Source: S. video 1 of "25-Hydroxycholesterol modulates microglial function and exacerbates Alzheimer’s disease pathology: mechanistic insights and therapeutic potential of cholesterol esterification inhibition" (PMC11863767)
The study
The authors use two-photon microscopy through a thinned skull to film microglia, the brain's resident immune cells, in living, anaesthetised mice. They ask whether 25-hydroxycholesterol (25HC), an oxidised cholesterol derivative, affects what these cells do, with Alzheimer's disease in mind.

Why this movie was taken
It compares microglia after focal laser damage in two treatments. Left panel (VEH): mouse injected intraperitoneally with vehicle. Right panel (25HC): mouse injected with 25HC, 10 mg/kg. Both are 3-month-old CX3CR1-GFP/+ mice without the Alzheimer's transgenes, in which CX3CR1-positive microglia carry GFP (green). The region is somatosensory cortex. A spot 15 µm across was irradiated at maximum laser power; the spot itself is not labelled. Stacks of 50 planes, 1 µm apart, were taken every minute for about 60 min; how they were combined for the movie is not stated. The printed clock (red) runs from 0 to about 59 min. Scale bar 30 µm.

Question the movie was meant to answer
How do microglia behave over the hour after a focal laser injury, and is there any difference between vehicle and 25HC?

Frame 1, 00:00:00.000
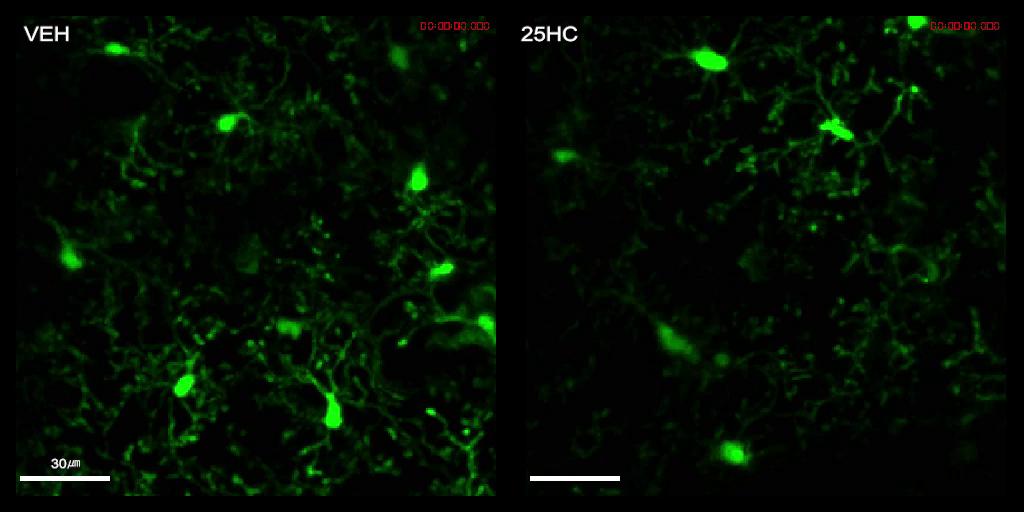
Microglia tile the cortex, each holding a small soma in place while fine, branched processes continually extend and retract to survey the surrounding tissue. In other laser-injury studies, damaged cells release ATP; this and its breakdown product ADP act through microglial P2Y12 receptors, and nearby cells send processes to the lesion within minutes, usually without moving their somata. The processes then wall off the damage. This experiment asks whether 25HC, an oxysterol that can lower plasma-membrane cholesterol and alter immune signalling (PMC10823077), changes that directed outgrowth.

At clock zero the microglia in both mice still look like surveying cells: GFP fills compact somata and thin branches running in many directions, with no ring or convergence on a common point. In the vehicle mouse, a cell below the centre carries a well-developed arbor reaching toward the middle. A faint, hazy patch lies near the centre of each field; it is probably the irradiated spot, although a dim, out-of-focus cell could look similar.

The starting points are not matched. The vehicle field shows more somata and a denser mesh of processes. Processes also stop short of each patch, leaving a nearly bare zone roughly 20 µm in radius in the vehicle mouse but 25-30 µm in the 25HC mouse. Laser-killed or bleached branches, cell spacing, imaging depth or treatment could each produce that. Tips in the 25HC mouse have farther to travel, so a later difference in response must be judged against this baseline.

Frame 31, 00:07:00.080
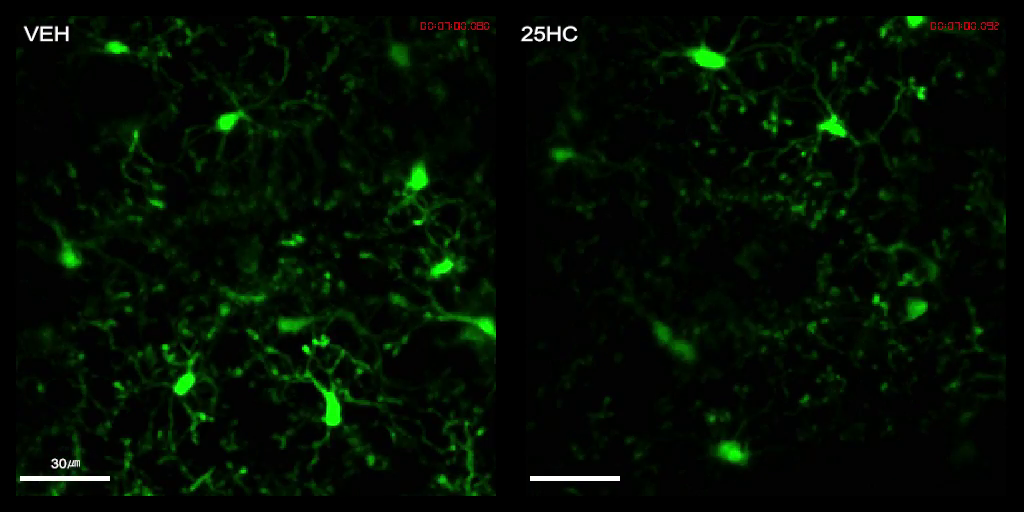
Microglia in both mice have switched from undirected surveying to directed outgrowth toward the injury. In the vehicle mouse, process tips swell into bright bulbs by about 3 min. By 5-7 min they gather into an arc just below the faint central patch, with a dimmer band of tips above it, while the upper cell sends long, straight branches toward it. This convergence supports the patch as the approximate lesion site. The somata stay put, so the cells are redeploying their branches, probably by actin-driven extension up an ATP/ADP gradient sensed through P2Y12.

The 25HC microglia respond too: beaded tips line up above and, more faintly, below the dark centre. At 7 min their front stands about 19 µm from the patch centre, against roughly 10 µm in the vehicle mouse. It also started farther out, and both fronts advance at roughly 1.5-2 µm/min, so the wider bare zone explains much of the gap and slower outgrowth is not needed. A soma-like body appears on the right at about 6 min; with neighbouring somata fixed, it may be a cell entering the imaged depth or a swollen process.

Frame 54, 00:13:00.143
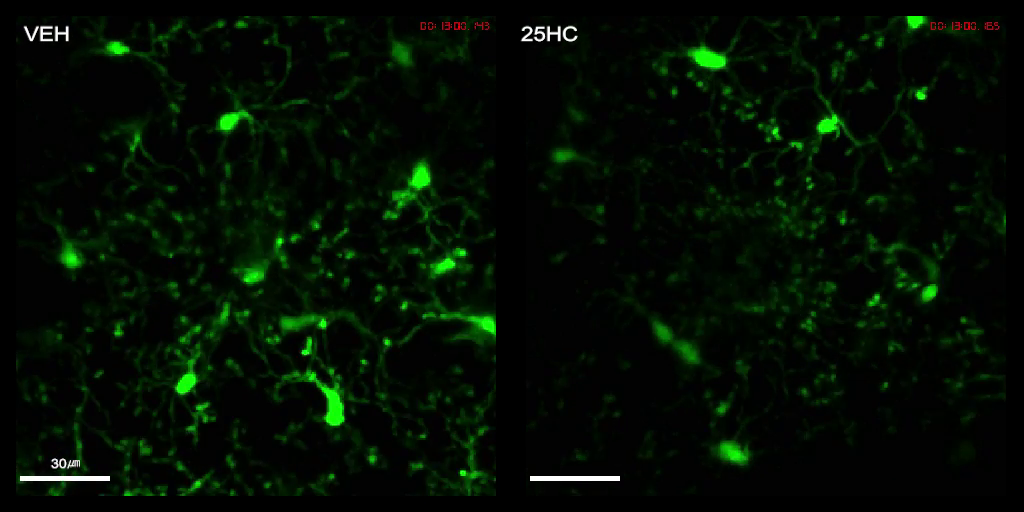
Microglia in the vehicle mouse have moved from approaching the injury to packing against it. The faint arc below the central patch condenses between about 9 and 13 min into a compact, bright cup, probably as GFP-filled tips crowd together and flatten on the damaged tissue. The cell below centre polarises: branches on its sides and rear thin or disappear, while those facing the lesion merge into fewer, longer processes, one advancing several micrometres by about 11 min and then largely holding. Probably the cell is recycling membrane and actin from surveying branches into the directed ones. Its soma stays in place.

In the 25HC mouse, bands of beaded tips close in from above, from the right and from below, shrinking the bare zone to roughly 10 µm from the patch centre by 13 min. Vehicle tips were that close some 5-6 min earlier. The tips have not yet merged into a cup, but their inward speed, about 1.5-2 µm/min, is close to that of the vehicle front, so a longer path fits better than slower outgrowth. The body on the right elongates, travels about 15 µm between 6 and 12 min, then rounds up and starts back, so it is motile, not merely coming into view.

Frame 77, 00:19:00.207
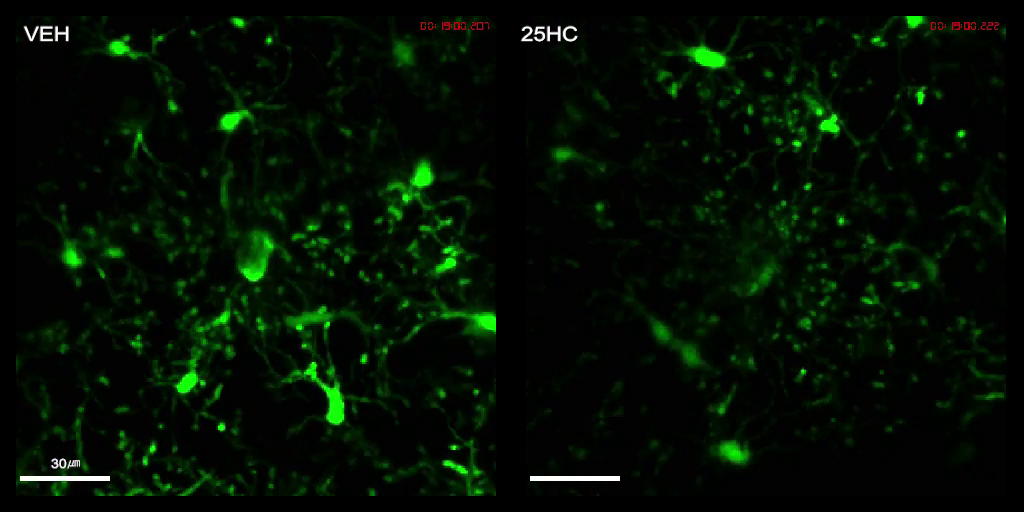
Vehicle microglia are now closing around the injury. Their cup holds as a bright lower edge until about 16 min, then its sides rise, and by 18-19 min GFP-filled processes form a nearly complete pouch around a dimmer core. The pouch is about 11 by 16 µm, close to the 15 µm irradiated spot. Tips are probably spreading and overlapping along the damaged surface to seal it off; the somata still hold their positions.

The 25HC microglia have now reached the contact stage too: a faint arc appears at the lower right of the dim centre at about 15-16 min and thickens by 19 min. It resembles the early vehicle cup, about 5 min later and weaker. Their tips crossed a wider bare zone at a similar speed, which explains most of the delay; fewer available processes could explain the weaker arc.

The body on the right in the 25HC mouse retraces its path, moving about 7 µm between 13 and 14 min to near where it first appeared, then is gone by 15 min. That speed and looping track make a swollen process unlikely; it is perhaps a CX3CR1-positive monocyte crawling along a vessel, as such cells do at several micrometres per minute in other organs (PMC8485030).

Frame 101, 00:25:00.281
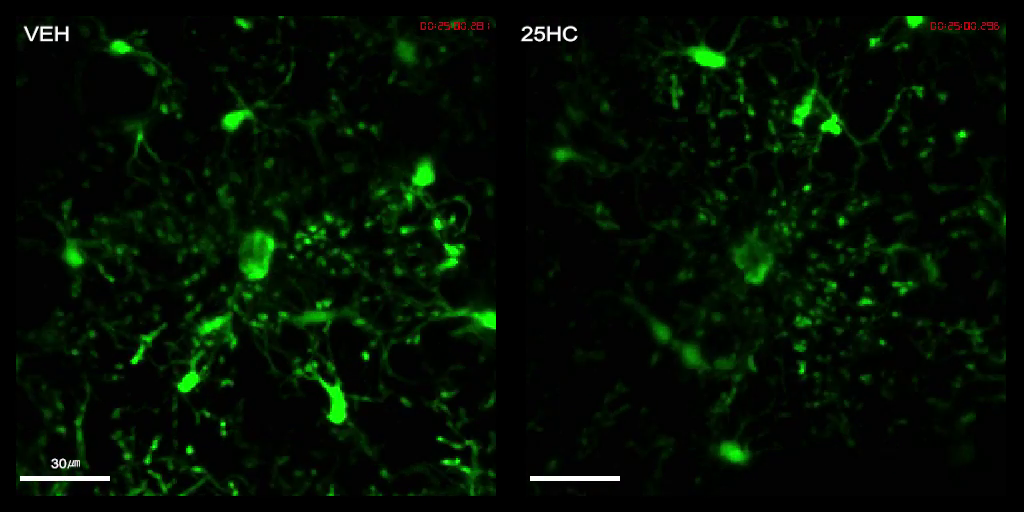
Microglia in the 25HC mouse are now enclosing their injury too, while the vehicle microglia mainly maintain their seal. In the 25HC field, the arc at the lower right of the dim centre gains opposing sides from about 21-22 min. By 24-25 min it is a rounded, uneven pouch roughly 15 µm across, close to the irradiated spot. These microglia can therefore sense, reach and wrap damage, about 6 min behind vehicle and with dimmer GFP. Most of the lag was already present when their tips arrived across the wider bare zone; fewer available processes could explain the dimmer wall.

The vehicle pouch keeps its size while its side walls brighten relative to its base, probably as processes redistribute over the surface. The long branch descending from the upper cell fades, perhaps because it retracts once contact is made, while from about 22 min a thick, rod-like process appears beside the lower-left soma, pointing at the lesion.

In the 25HC mouse, a compact body forms beside the upper-right soma from 21 min, either a swollen process or an arriving cell. The hazy, beaded cell at lower left extends a branch sideways, beneath the lesion rather than straight toward it, so not all remodelling is clearly lesion-directed.

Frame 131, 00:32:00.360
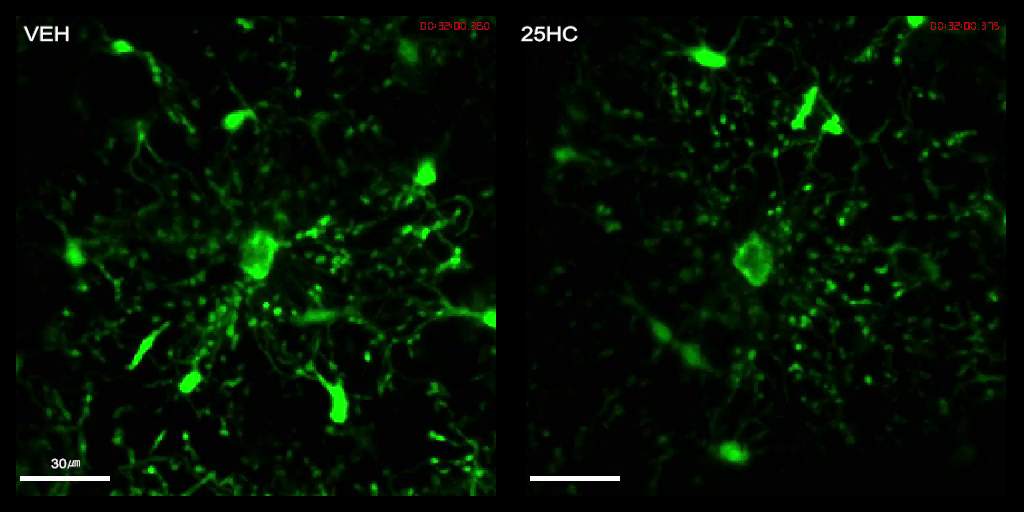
Microglia in the 25HC mouse have now closed their barrier. The uneven pouch becomes a continuous, angular rim around a dimmer core by about 26-27 min, then brightens while its outline, about 14 by 17 µm, stays nearly fixed. Processes are probably filling gaps and overlapping. Closure trails vehicle by roughly 7-8 min, of which about 5 min was already present when the tips arrived from farther out, so the lag cannot be attributed to 25HC.

Vehicle microglia keep their pouch the same size, yet its core looks less dark, perhaps as processes cover its upper and lower faces or enter the damaged tissue. Supply continues from farther away: the upper-left cell extends a beaded branch about 9 µm toward the lesion from 25 min, roughly 1 µm/min, and the rod beside the lower-left soma lengthens. The thick segment between the pouch and that soma dissolves by about 30 min into a beaded stream between them. Somata remain in place, so recruitment still relies on branches.

In the 25HC mouse, the hazy cell's sideways branch disappears by 27 min, suggesting transient exploration, while the compact body beside the upper-right soma elongates into a rod.

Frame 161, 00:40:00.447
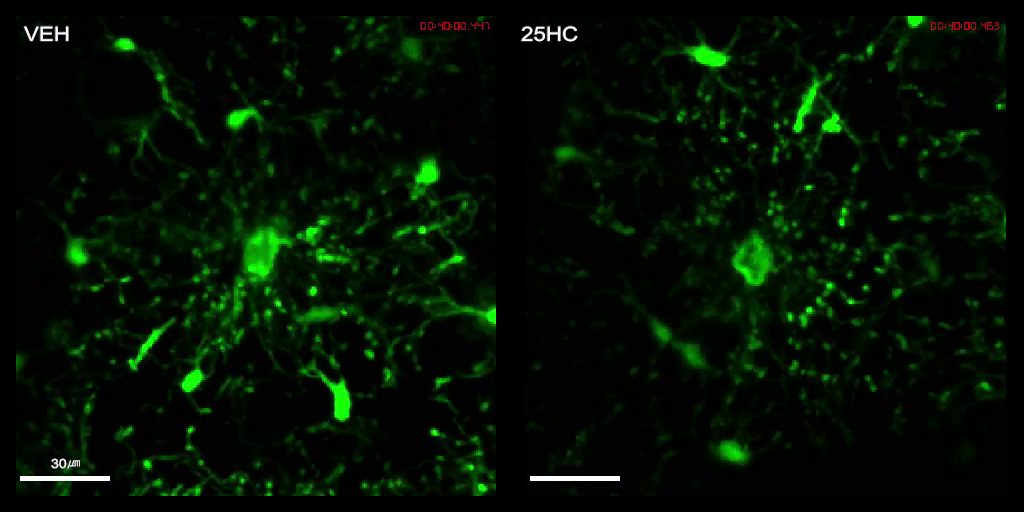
Microglia in both mice have enclosed their lesions but go on recruiting processes around them. The pouch outlines and somata hold, yet GFP in the shell just outside the barrier, 10-14 µm from its centre, rises by about 40% in the vehicle mouse and 20% in the 25HC mouse, while more distant tissue changes little. The guidance signal has therefore not ended. In other cortical laser lesions, too, distant processes keep moving inward after the first convergence has levelled off (PMC7769883).

In the vehicle mouse, the pouch's dim core continues to fill until rim and centre are hard to tell apart, supporting the earlier idea that processes cover its upper and lower faces or enter the damaged tissue. The dense beaded stream from the lower-left soma loosens into a fan of finer strands that still point at the lesion, and the upper-left cell's branch advances a further 6-7 µm.

The 25HC core begins to fill as well, brightening more than its rim, but a dark pocket remains. The angular rim becomes more scalloped by 40 min, probably as individual tips shift along it. A faint beaded column beneath the pouch suggests continued, modest supply. The rod beside the upper-right soma thins but stays put, unlike the earlier motile body.

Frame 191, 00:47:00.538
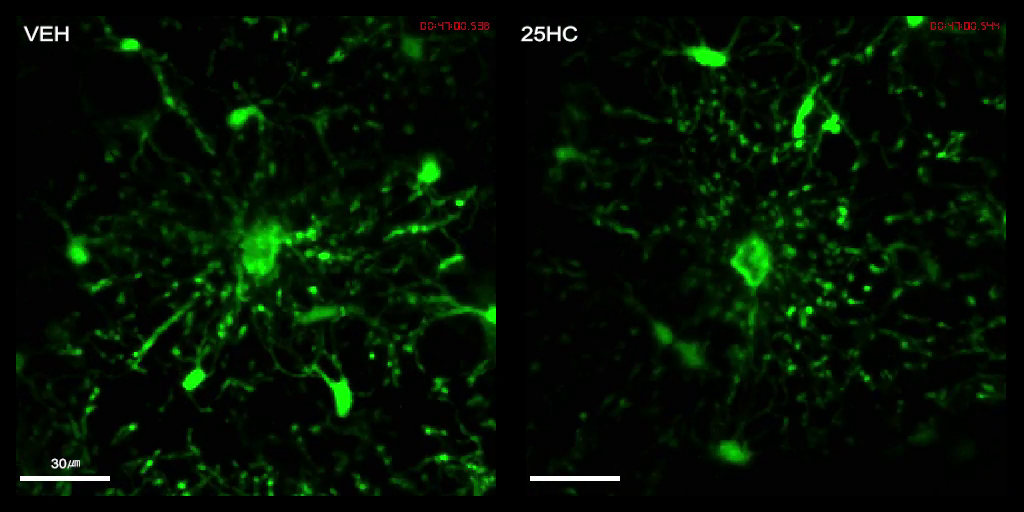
Recruitment continues: microglia in both mice still send material toward the lesion, and the shell of processes just outside each barrier brightens by a further 20-35%. In the vehicle mouse, the short, thick rod beside the lower-left soma stretches into a thinner, beaded strand. Its lesion-facing end advances roughly 10 µm, mostly between 42 and 45 min, while its rear barely moves, so the process is probably extending and spreading its contents rather than crawling. The upper-left cell's branch creeps on by a few micrometres, and beads to the right of the pouch line up into a chain joining it.

The vehicle pouch widens by about 1 µm in radius, loses its crisp edge and merges with incoming processes. Nearby processes stay sharp, so this is probably remodelling rather than defocus.

The 25HC microglia keep an angular rim around a smaller, less dark pocket. The beaded column beneath it becomes a more continuous thread, and branches from the bottom soma still point up toward it, supporting late supply. The rod beside the upper-right soma lengthens by about 5 µm toward the lesion. Somata hold still in both mice, except that the rear of the vehicle cell at lower right draws in by about 2 µm beyond the common drift.

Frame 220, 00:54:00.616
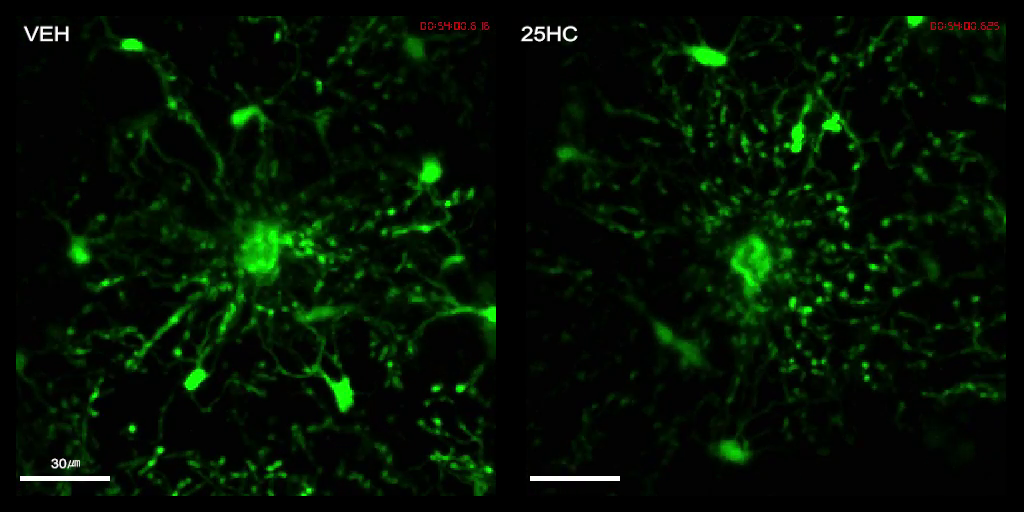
Microglia in the 25HC mouse are now remodelling and thickening a barrier that had long stayed sharply outlined. The thread beneath the pouch breaks into beads and haze from about 48-51 min, while the rim thickens, folds and grows a short tail on that side, and GFP in the shell outside it rises by about 30%. Late-arriving processes are probably piling onto the barrier. Its core gains little here and still holds a dark pocket, so it remains less filled than the vehicle pouch, though the uneven baseline leaves the cause open.

Supply continues from the upper right: the rod's rear empties and its GFP gathers at the lesion-facing end, shifting the bright mass by about 8 µm toward the lesion, and a fine branch appears below it by about 51 min. Contents may be flowing forward inside a swollen process, or an arriving cell may be drawing up its rear; the soma beside it does not move.

Vehicle microglia hold their filled pouch at nearly constant size. The upper-left cell still extends a long branch several micrometres toward the lesion, so guidance persists, while the bead chain right of the pouch loosens. The lower-right cell's rear has now drawn in by about 4 µm beyond the common drift, either a small shift of the cell body toward the lesion or tapering of its rear; other somata stay put.

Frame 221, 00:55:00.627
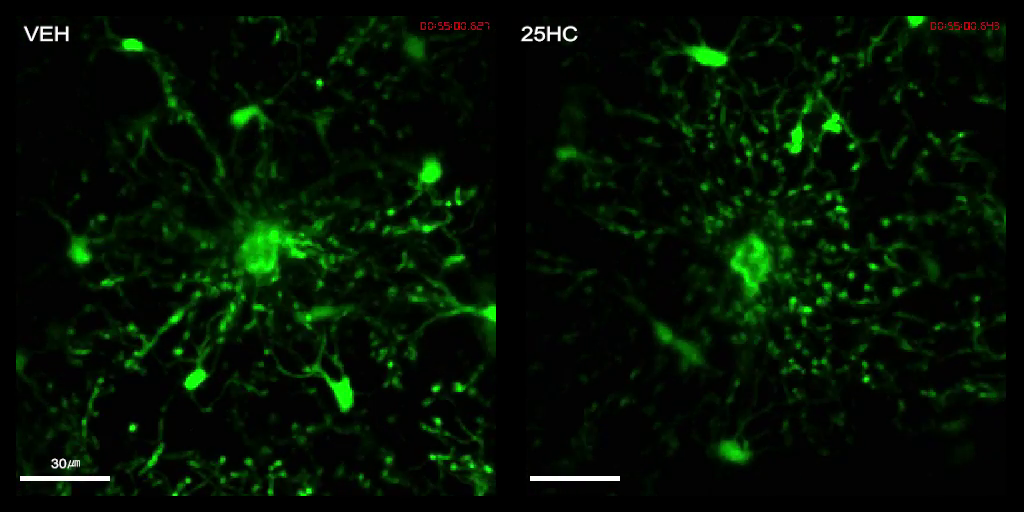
Over this single minute, microglia in both mice mostly hold their barriers: pouch size and soma positions stay the same. The clearest change is local supply in the vehicle mouse. Separate GFP-filled beads just right of the pouch give way to short, elongated strands running into its wall, and GFP rises by about 20% next to the wall while falling by a similar share 15-20 µm from the lesion centre. These are probably bulbous process tips stretching inward and merging with the barrier, although small shifts in which depths are captured could also join or separate beads. This chain had loosened only minutes ago, so contact on this side seems to be repeatedly remade. Branches from the cell at lower right still point toward the lesion, with little net advance.

In the 25HC mouse, the folded rim persists and its core stays as bright as it was a minute ago, still somewhat darker than the rim. Filling is therefore partial and holding, not reversing.

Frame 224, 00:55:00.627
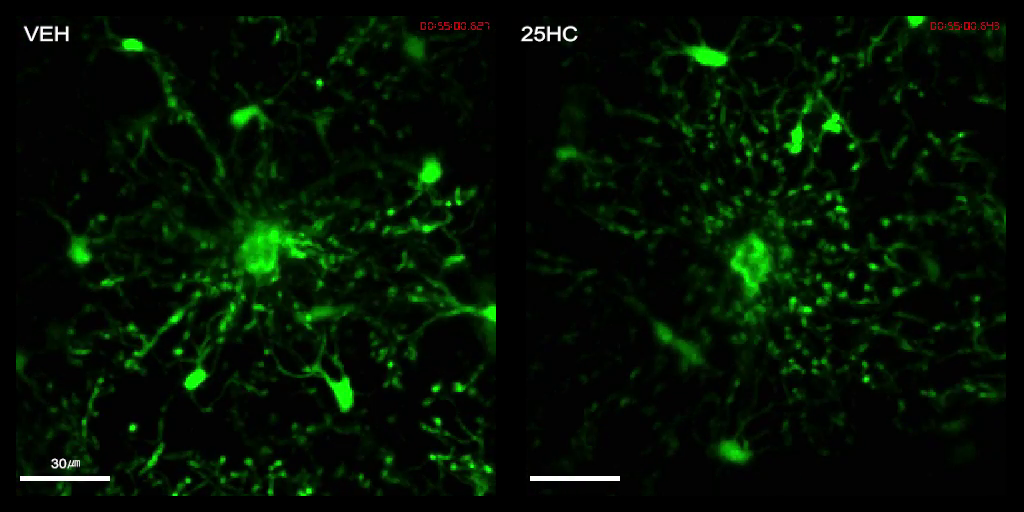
Neither the vehicle nor the 25HC microglia can be said to have done anything here: the printed clock stays at 55 min and every soma, process and barrier is unchanged, so this is the same time point shown again. The lack of change is not evidence that the barriers are stable or that recruitment has stopped.

The held view does show how each response is supplied. Around the vehicle pouch, branches point inward from several sides, including the cells below it. In the 25HC mouse, beaded processes are dense above and to the right of the folded rim but sparse to its lower left, where few microglial branches were present at the start. Local process availability therefore probably still shapes the 25HC response, and remains an alternative to a drug effect.

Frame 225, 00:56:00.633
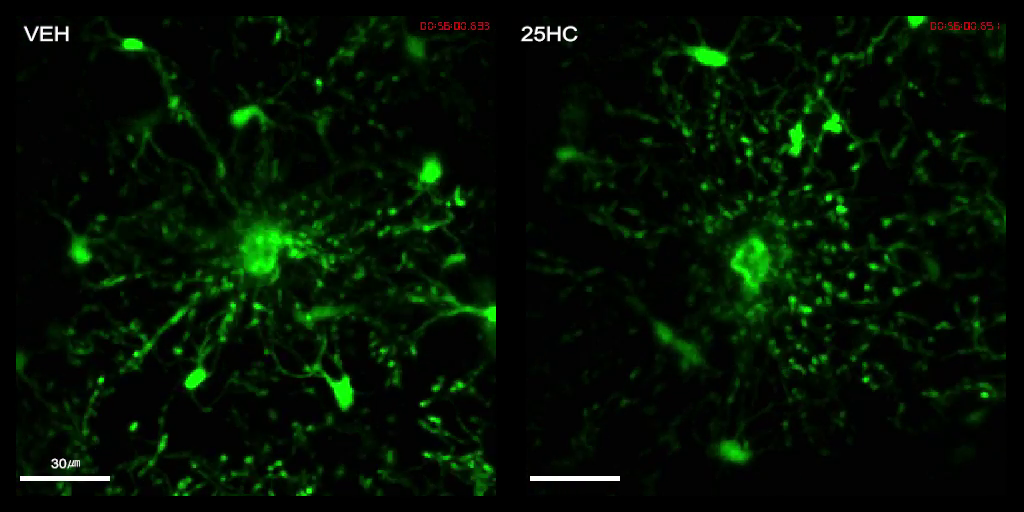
Over this minute, barrier size and main shafts hold in both mice while individual process tips keep rearranging. In the vehicle mouse, the elongated strands entering the pouch from the right break partly back into beads, but the connection remains and the GFP gained next to the wall stays there. Material that moved in a minute ago has therefore been kept, even as the tips carrying it change form; small shifts in captured depth could account for some of the beading. The thicker branches of the two cells below the pouch keep their course toward the lesion without clear net advance, so their main shafts are more stable than the tips.

The 25HC microglia keep a folded rim around a darker core, so filling remains incomplete. The rod beside the upper-right soma becomes lumpier without shifting measurably, which over a single minute cannot separate a remodelling process from a resting cell.

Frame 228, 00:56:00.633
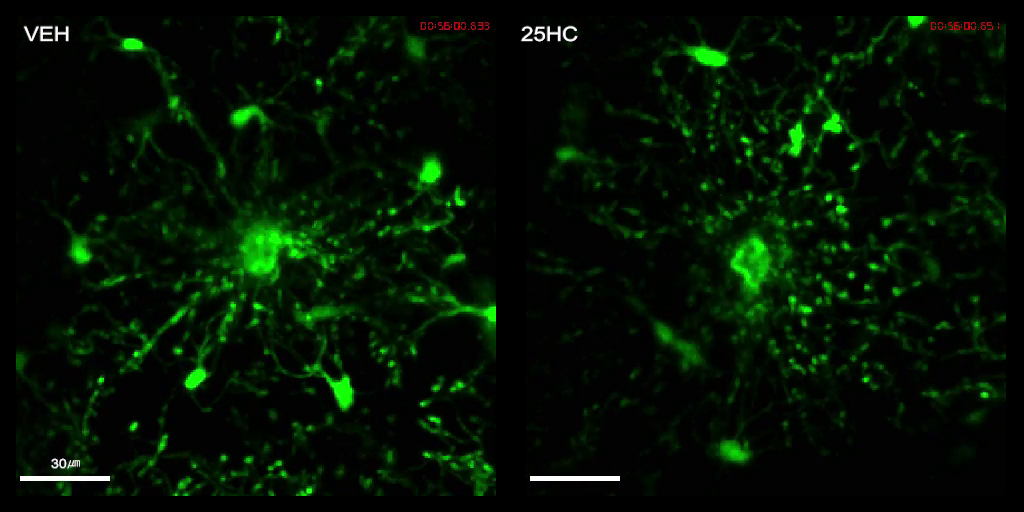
The microglia in neither mouse can be judged to have changed: the printed clock stays at 56 min and the somata, processes and barriers are identical, so this is the same time point held on view. It says nothing about whether the barriers are stable.

The held view does show how far the vehicle cells below the pouch have committed to the lesion. The lower-right cell sends its visible thick branches from its lesion-facing pole and has almost none behind it, while the lower-left cell directs several branches inward but keeps one thin process that leaves its rear and loops sideways. Polarisation is therefore strong but not complete, and probably leaves some surveying capacity in cells otherwise devoted to the barrier. Rear branches too thin or too dim to detect could make the lower-right cell look more one-sided than it is.

